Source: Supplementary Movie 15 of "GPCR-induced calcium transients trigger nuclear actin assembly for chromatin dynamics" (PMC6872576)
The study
The authors add receptor ligands or calcium-raising drugs to living mouse NIH3T3 fibroblasts, film actin in the nucleus, and test whether the formin INF2, an actin regulator, has a role.

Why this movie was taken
It is the control-siRNA condition of an INF2 silencing and rescue experiment with the ligand LPA (20 µM); companion movies show INF2 siRNA without and with re-expressed INF2. Cells stably express nAC-GFP (gray), an actin nanobody with a nuclear localization sequence. They were transfected with AC-mCherry-NES (red), an actin probe kept in the cytoplasm, plus BFP alone and AlexaFluor 647-labelled control siRNA; these last two colours are not evident in the two frames seen. Left: gray only; right: gray and red merged. Live confocal imaging; the clock, read as min:s, runs 00:00 to 03:00 in 37 frames, so about 5 s apart. In companion movies the stimulus is added at time zero; this is not confirmed here. A scale bar is drawn; its length is not given for this movie (20 µm in similar ones).

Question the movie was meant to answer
Does the nuclear or cytoplasmic actin signal change after LPA in control-siRNA cells, and if so when, where and in which cells?

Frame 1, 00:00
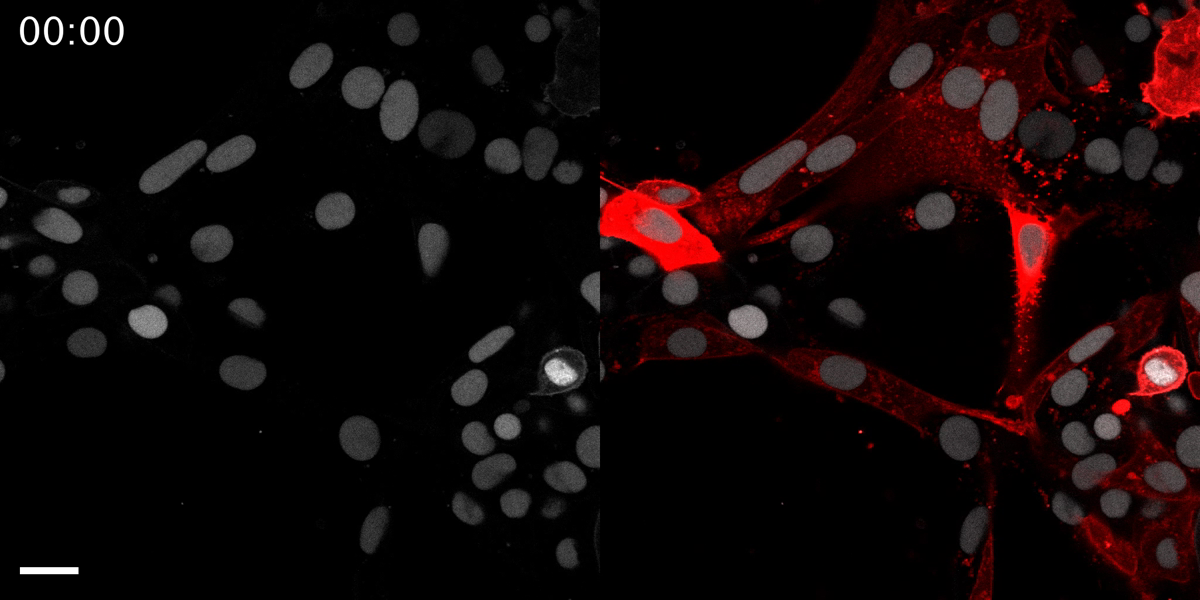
These fibroblasts keep actin in two connected pools: a cytoplasmic one, with cortex and protrusions, and a smaller nuclear one, where monomers normally predominate and filaments form only transiently. LPA acts on G-protein-coupled receptors. In other work, Gq signalling releases calcium from the ER, and calcium can activate INF2, a formin that nucleates and elongates actin, partly at ER membranes continuous with the nuclear envelope. Control siRNA should leave INF2 in place, so this movie sets the normal response against which silencing is judged. Because both probes bind actin, assembly should appear as their redistribution into filaments or a perinuclear rim, rather than simply as more probe.

At the outset most cells look unstimulated. nAC-GFP fills their nuclei smoothly, without resolvable filaments, suggesting little assembled nuclear actin; differences in brightness between nuclei probably reflect expression level. AC-mCherry-NES is present in only some cells, excluded from their nuclei, and marks cell edges, fine protrusions and scattered puncta. The strongly expressing spindle-shaped cell has dense signal around its nucleus already, so perinuclear brightness there cannot by itself count as a response. A rounded cell with a very bright, patchy nucleus is atypical, perhaps stressed or overexpressing the probe, and is a poor guide to the population.

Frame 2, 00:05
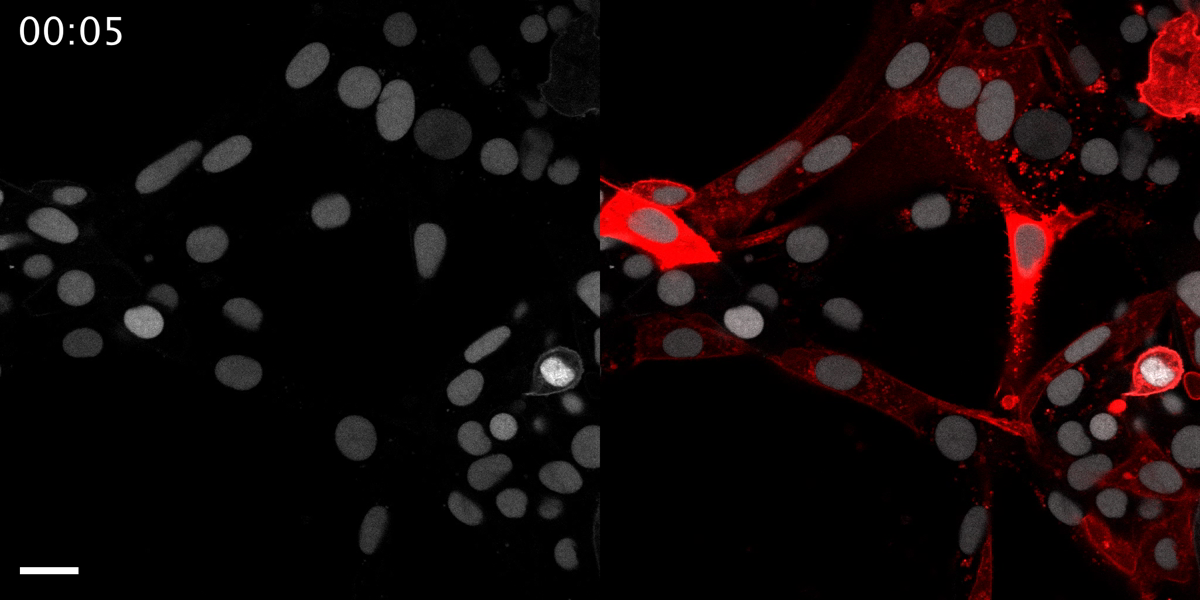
The cells show no convincing actin response yet: nAC-GFP remains smooth in their nuclei, with no new filaments or bright rim, so the nuclear pool still appears largely unassembled. AC-mCherry-NES also forms no new perinuclear ring in the moderately expressing cells, where one would be easiest to recognise. If LPA was added at time zero, the ligand may still be mixing, and receptor, Gq and calcium signalling would have had only seconds to act on INF2.

The spindle-shaped cell's short side process and the fine spikes along its edges are clearer, and cytoplasmic puncta in a neighbouring cell stand out more. Rapid cortical actin assembly could contribute, but the whole field has shifted together and several nuclei are cut at a different level, so a small change in focal plane is the likelier explanation. These changes therefore cannot be taken as the onset of a response.

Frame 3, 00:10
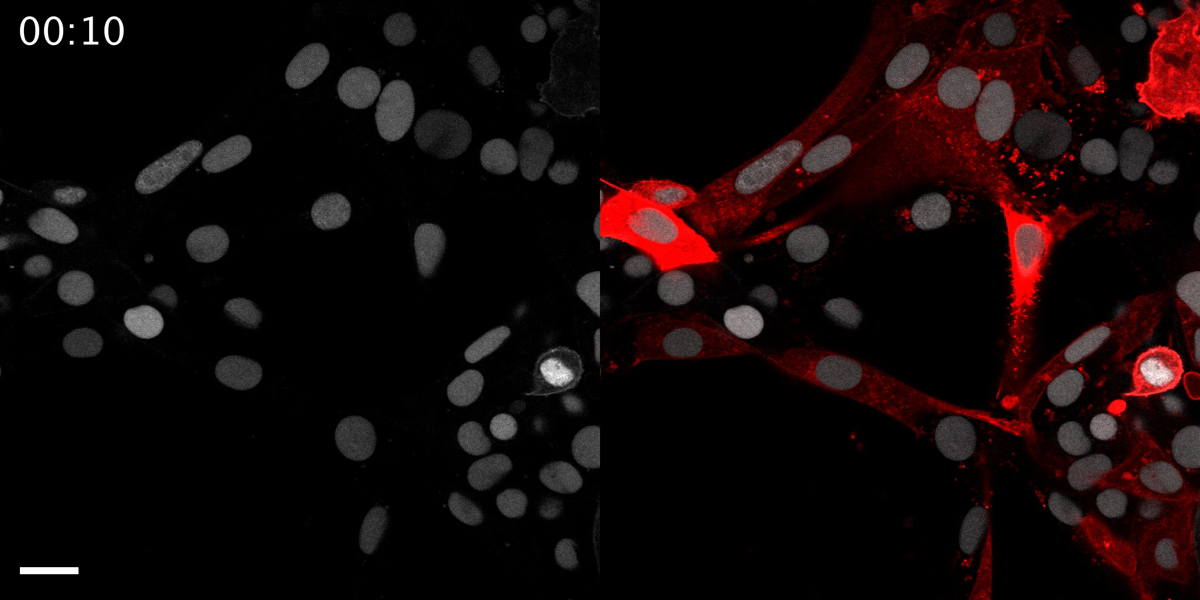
The first cells now assemble nuclear actin and loosen their cortical actin within the same 5 s. nAC-GFP turns from smooth to a grainy, net-like pattern in the elongated nucleus at the left end of the upper cell group, in the small nucleus of the cell pressed against the brightest, polygonal cell, and more mildly in the isolated nucleus of the central gap. Most other nuclei stay smooth, so onset is staggered. The focal plane has moved back since 00:05, but these nuclei were also smooth at 00:00 in a similar plane, and many of their neighbours remain so, so refocusing does not explain the grain.

The cytoplasmic change is clearest in the long cell below the gap and the cell at its far end. AC-mCherry-NES rises through their interiors while their bright edges lose contrast, from about twice the interior to about 1.35 times in the long cell. A perinuclear ring is not resolved. The spindle-shaped cell's dimmer side process and most of the change in the thin part of the broad upper cell only reverse the focal shift at 00:05.

This speed fits a calcium signal switching on INF2 while cortical actin disassembles (as in PMC5140269), but neither calcium nor INF2 is imaged. Differences in LPA arrival or calcium timing could explain the stagger.

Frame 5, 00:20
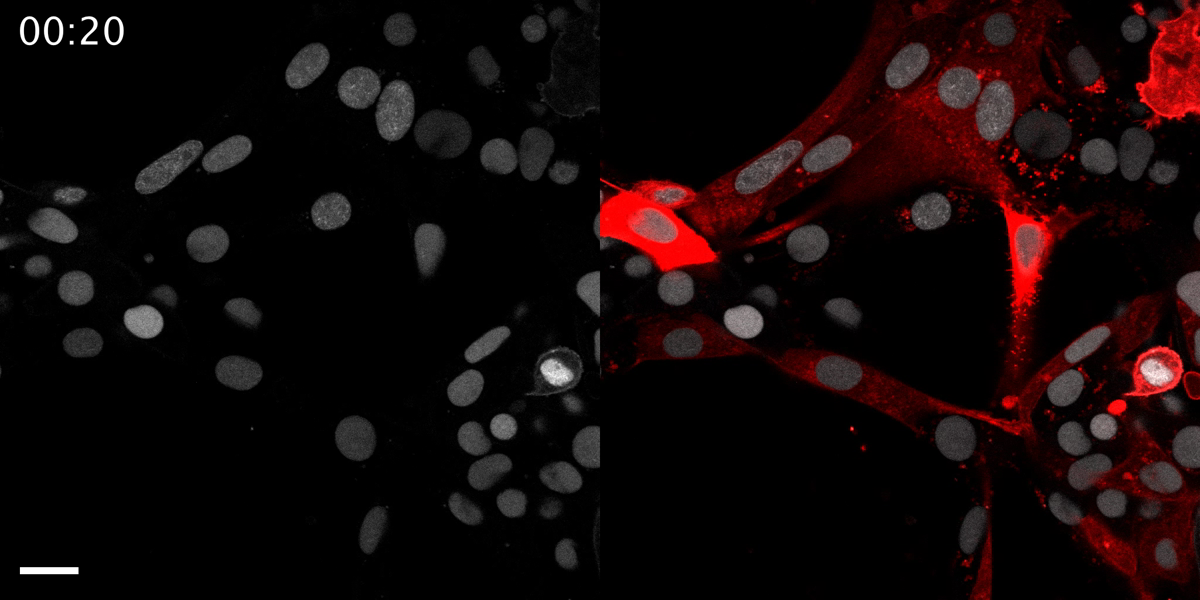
Nuclear actin assembly is spreading through the upper cell group. The oval nucleus in the middle of the row and its round neighbour turn grainy by 00:15 and by 00:20 hold fine bright nAC-GFP spots and short strands; the oval nucleus on the other side of the round one and two small nuclei at the group's upper margin gain a weaker texture. The elongated, isolated and small left-hand nuclei strengthen theirs, so assembly outlasts single-frame flicker. Overall nuclear brightness barely changes, suggesting that probe already inside is redistributing onto new filaments.

Most nuclei in the lower right group remain smooth, as does the large dim nucleus, so cells differ in timing or sensitivity. The isolated cell responds with little AC-mCherry-NES beyond puncta, so strong expression of that probe is not required.

The cytoplasmic response deepens too. In the long cell below the gap, interior signal rises further and edges stand out less; between the round and oval nuclei, and around one nucleus in the lower right group, cytoplasm beside the nucleus fills in. The rise extends into the surrounding cytoplasm rather than forming a sharp ring, as expected if filaments form along much of the ER. Calcium-activated INF2 remains a plausible driver, probably with unequal calcium timing between cells.

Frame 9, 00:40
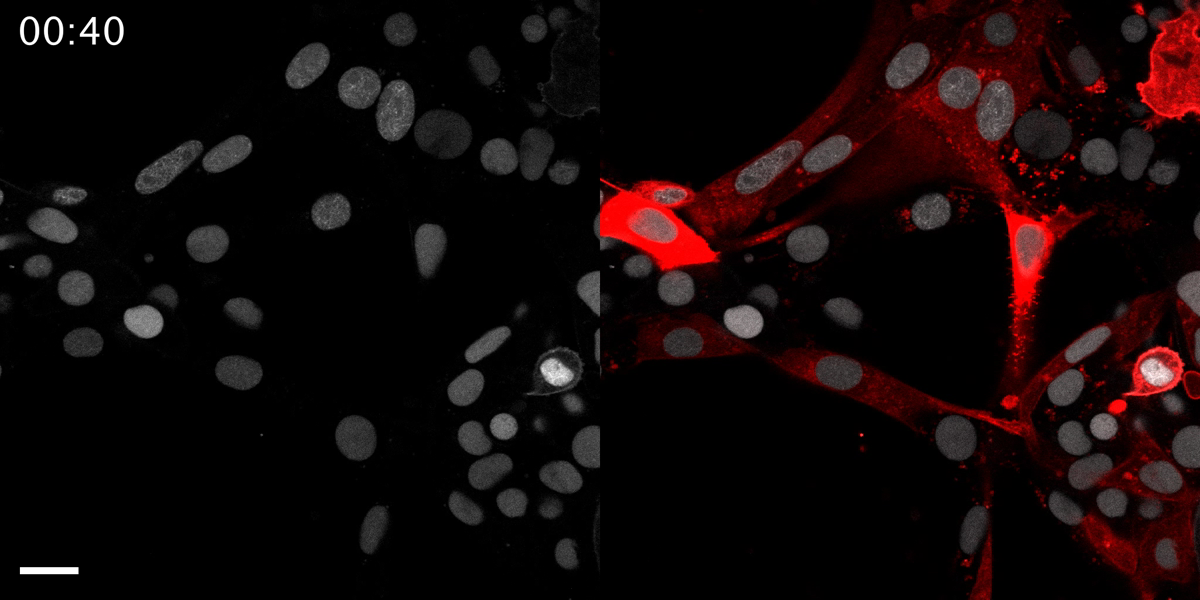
The nuclear actin response is now near its height and being remodelled in cells that had already responded. In the isolated nucleus, nAC-GFP spots resolve into a net of short strands by 00:25–00:30 that is still present at 00:40. The oval nucleus of the upper group shows brighter, curved strands, the elongated nucleus keeps its mesh, and the small left-hand nucleus develops the coarsest strands in the field. Spots are probably growing or bundling into longer filaments, with assembly matching or exceeding disassembly. The dimmer nucleus of the cell beyond the long one also gains a weak grain; most nuclei in the lower right group and the large dim nucleus stay smooth.

The cytoplasm remains in its redistributed state. In the long cell, AC-mCherry-NES edges reach their lowest contrast, only about 1.2 times the interior, and signal stays high in cytoplasm beside several nuclei. The spindle-shaped cell's side process and tail brighten at 00:35–00:40, but its nucleus and others change outline together then, so this is a focal shift and not cortical recovery. Nuclear assembly and loss of cortical contrast therefore overlap, as expected if one signal, perhaps calcium, acts on both compartments.

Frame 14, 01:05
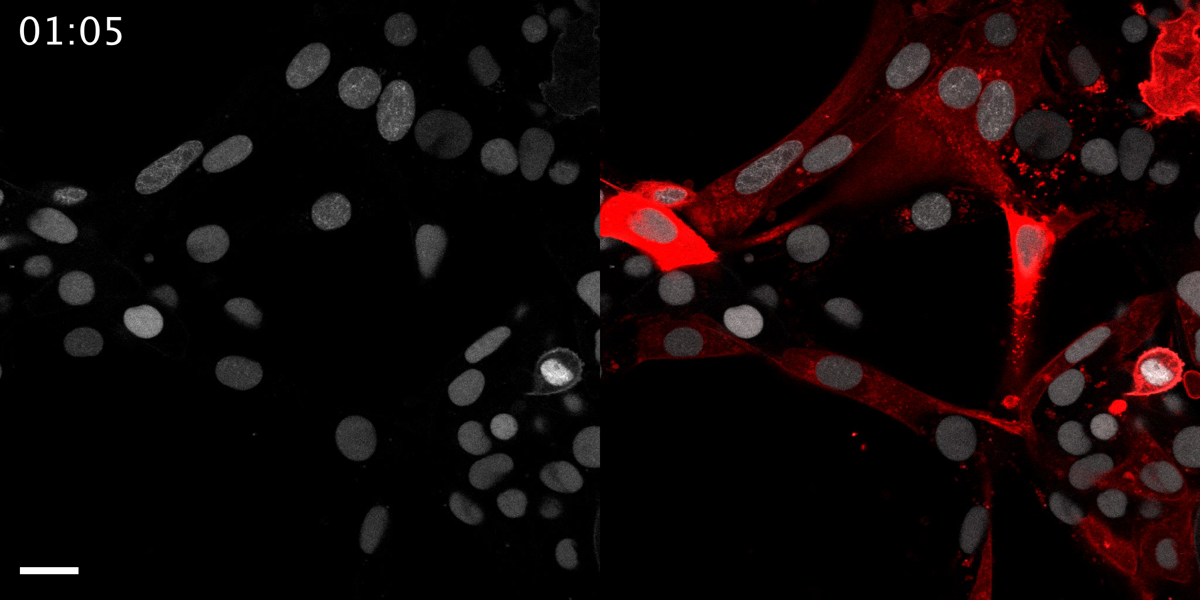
Cortical actin begins to return while nuclear filaments persist. From about 00:55, AC-mCherry-NES edges in the long cell and the cell beyond it start to regain contrast as their interiors dim, and the perinuclear cytoplasm of the lower right cell that had filled in begins to clear. This follows a plateau of roughly half a minute, so the cytoplasmic response is a pulse that has started to reverse.

nAC-GFP still marks strands or mesh in the isolated, elongated, round and oval nuclei and coarse strands in the small left-hand nucleus, all at close to their strongest texture. Any softening is little more than frame-to-frame variation, so net disassembly is not established. Most nuclei in the lower right group and the large dim nucleus remain smooth.

A faint rounded outpocketing appears at about 01:00 on the cell with the small nucleus, and a compact bulge forms on the spindle-shaped cell's flank. These are probably blebs, where the membrane lifts off a weakened cortex.

The fast assembly trigger has probably weakened, with nuclear filaments sustained by slow turnover or continued low-level nucleation. Probe binding could also stabilise them, so persistence alone does not show that INF2 is still active.

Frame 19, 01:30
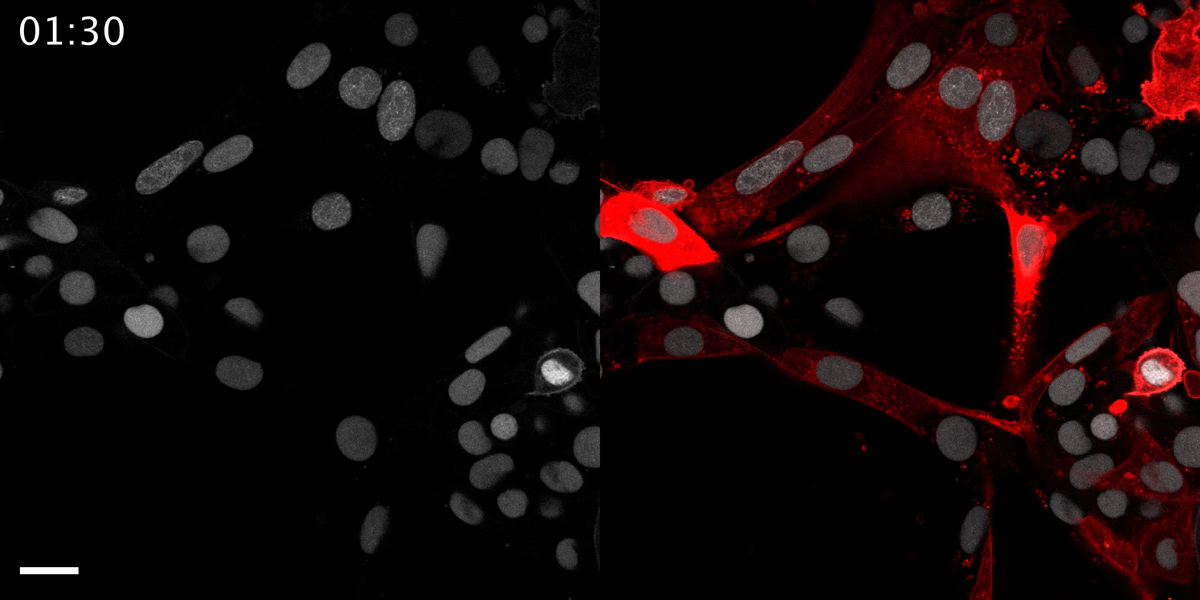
Nuclear filaments now begin to disassemble unevenly while cortical actin recovers quickly. nAC-GFP still outlines strands in the isolated, oval, round, elongated and small left-hand nuclei, but texture has declined modestly in several of them. The oval nucleus on the other side of the round one, which responded weakly, has lost over half of its gain. Nuclei on the lower right still show no clear response, so it looks confined to a subset of cells rather than merely delayed in the others.

In the long cell, AC-mCherry-NES edges rise from about 1.35 to 1.7 times the interior, and in the cell beyond it they now exceed their starting contrast. Cortical recovery is thus running ahead of clearance in most strongly responding nuclei.

The outpocketing on the cell with the small nucleus grows into a clear ring-shaped bleb, its edge marked by AC-mCherry-NES as if a thin actin cortex is reassembling under the membrane, and the spindle-shaped cell's flank bulge becomes more distinct. LPA can also act through G12/13 and Rho to raise cortical contractility, separately from calcium-activated INF2. Contraction against a cortex that has just been loosened is a plausible cause, but neither tension nor Rho is imaged.

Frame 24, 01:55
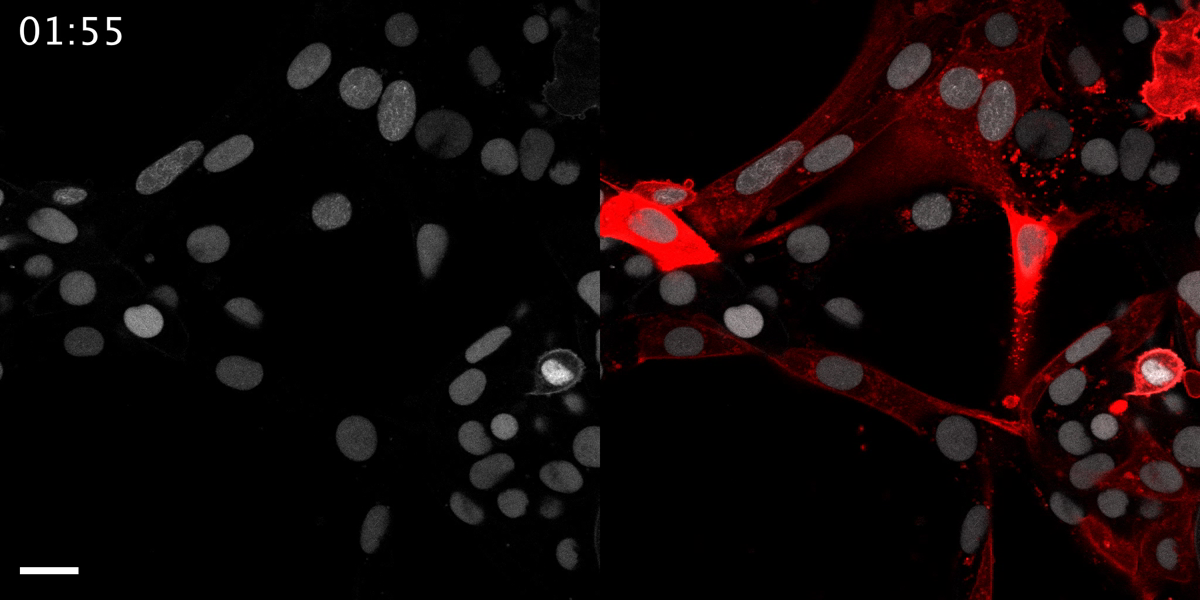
Nuclear actin filaments are being lost in most responding cells, with disassembly outpacing new assembly. In the isolated nucleus, the nAC-GFP strands thin over about 25 s into a fine grain; in the oval nucleus of the upper group the bright curved strands become fainter and shorter; the elongated nucleus's mesh and the small left-hand nucleus's strands also soften. The weakly responding oval nucleus beyond the round one is nearly smooth again, whereas the round one still holds a bright spot. Average nuclear brightness stays nearly constant, so probe is probably spreading back through the nucleoplasm rather than bleaching or leaving. No new nuclei respond.

Cortical actin completes its return. By about 01:40–01:50 AC-mCherry-NES edges in the long cell regain their starting contrast while its interior falls to near its starting level; the cell beyond it is already above its start. The bleb on the cell with the small nucleus and the spindle-shaped cell's flank bulge persist.

The cytoplasmic pulse has therefore reversed while much nuclear actin is still assembled. This fits a transient nucleation signal, perhaps calcium-activated INF2, fading while filaments turn over more slowly in the nucleus; neither calcium nor INF2 activity is imaged.

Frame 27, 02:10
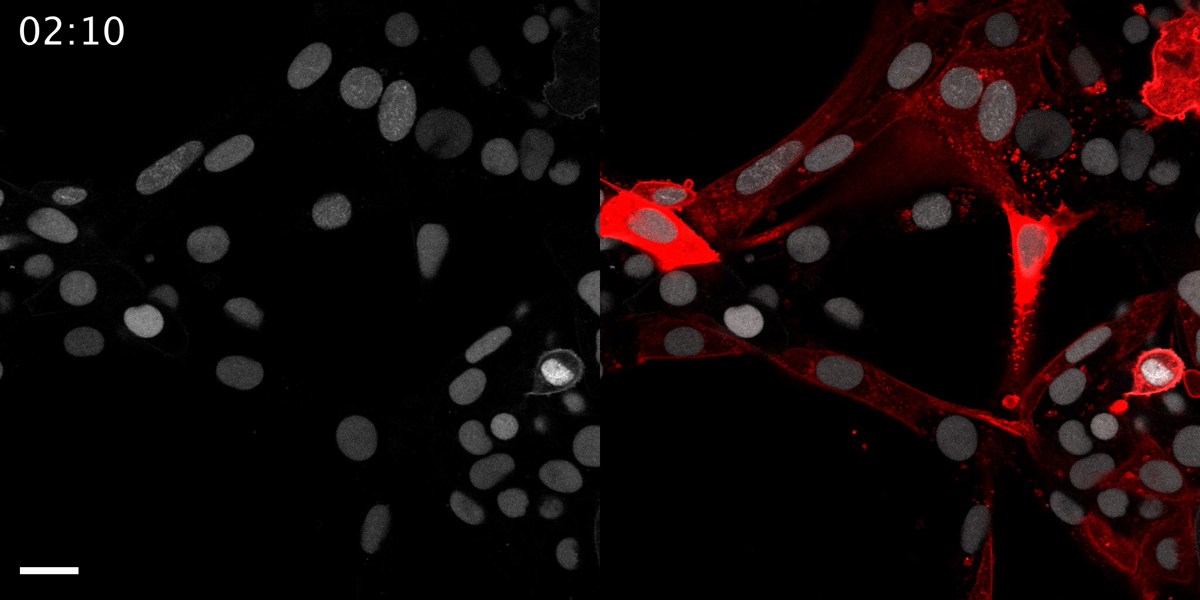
Nuclear filament loss continues slowly in several responding cells. Over these 15 s nAC-GFP texture declines a little further in the oval and round nuclei of the upper group and in the elongated nucleus, although all three still hold fine short strands, and the oval one keeps a bright spot near one end. The isolated nucleus changes least, with a low-contrast grain close to its starting state. The focal plane is moving again, as nuclear outlines in several cells show, so the amount lost is uncertain and cannot be read as either a plateau or a final state. The other nuclei stay smooth, so no late responders appear.

Cortical actin holds its recovered position: AC-mCherry-NES edges in the long cell and the cell beyond it are now slightly sharper than at the outset, and their interiors remain dim. The ring-shaped bleb on the cell with the small nucleus persists with a brighter rim, probably as cortex reassembles in it. The spindle-shaped cell's flank bulge loses its outline and its side process brightens, but both follow the change of plane and do not show new polymerisation. Residual nuclear filaments are probably turning over slowly or stabilised by the probe; these images cannot distinguish the two.

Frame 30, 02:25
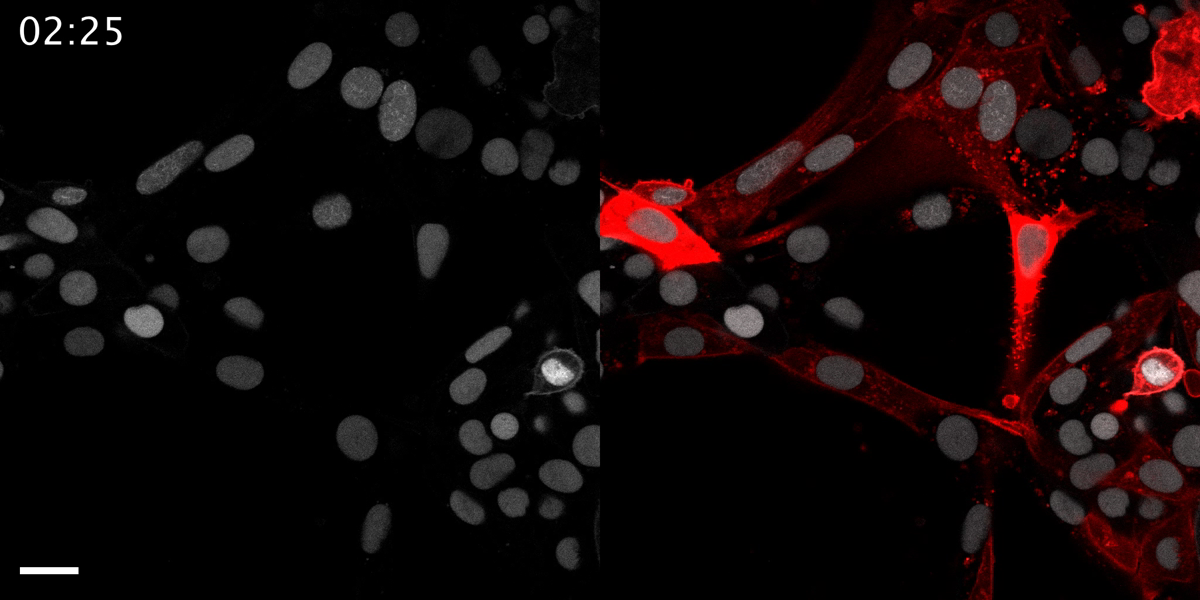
Nuclear actin loss has nearly stalled in most responding cells, while the elongated nucleus goes on softening slightly. nAC-GFP texture in the oval and isolated nuclei does not change measurably over these 15 s, and short strands remain in the oval and round ones. The oval nucleus's bright end spot becomes less distinct, but its strands remain, so this is probably local turnover or movement out of the plane. The focal plane is still shifting, seen in the smaller outline of the isolated nucleus, which limits how much small differences mean. No other nuclei join.

The cytoplasmic pool is nearly steady: edges of the long cell and the cell beyond it keep their recovered contrast, and the bleb on the cell with the small nucleus remains, with a bright rim. Brighter spikes and side process in the spindle-shaped cell again follow the plane. Coarse AC-mCherry-NES puncta around the large dim nucleus stay bright in a cell with little diffuse signal and do not change with the cortical response. They may be vesicles holding degradation-resistant mCherry rather than actin, so cell edges are the better guide to cortical actin.

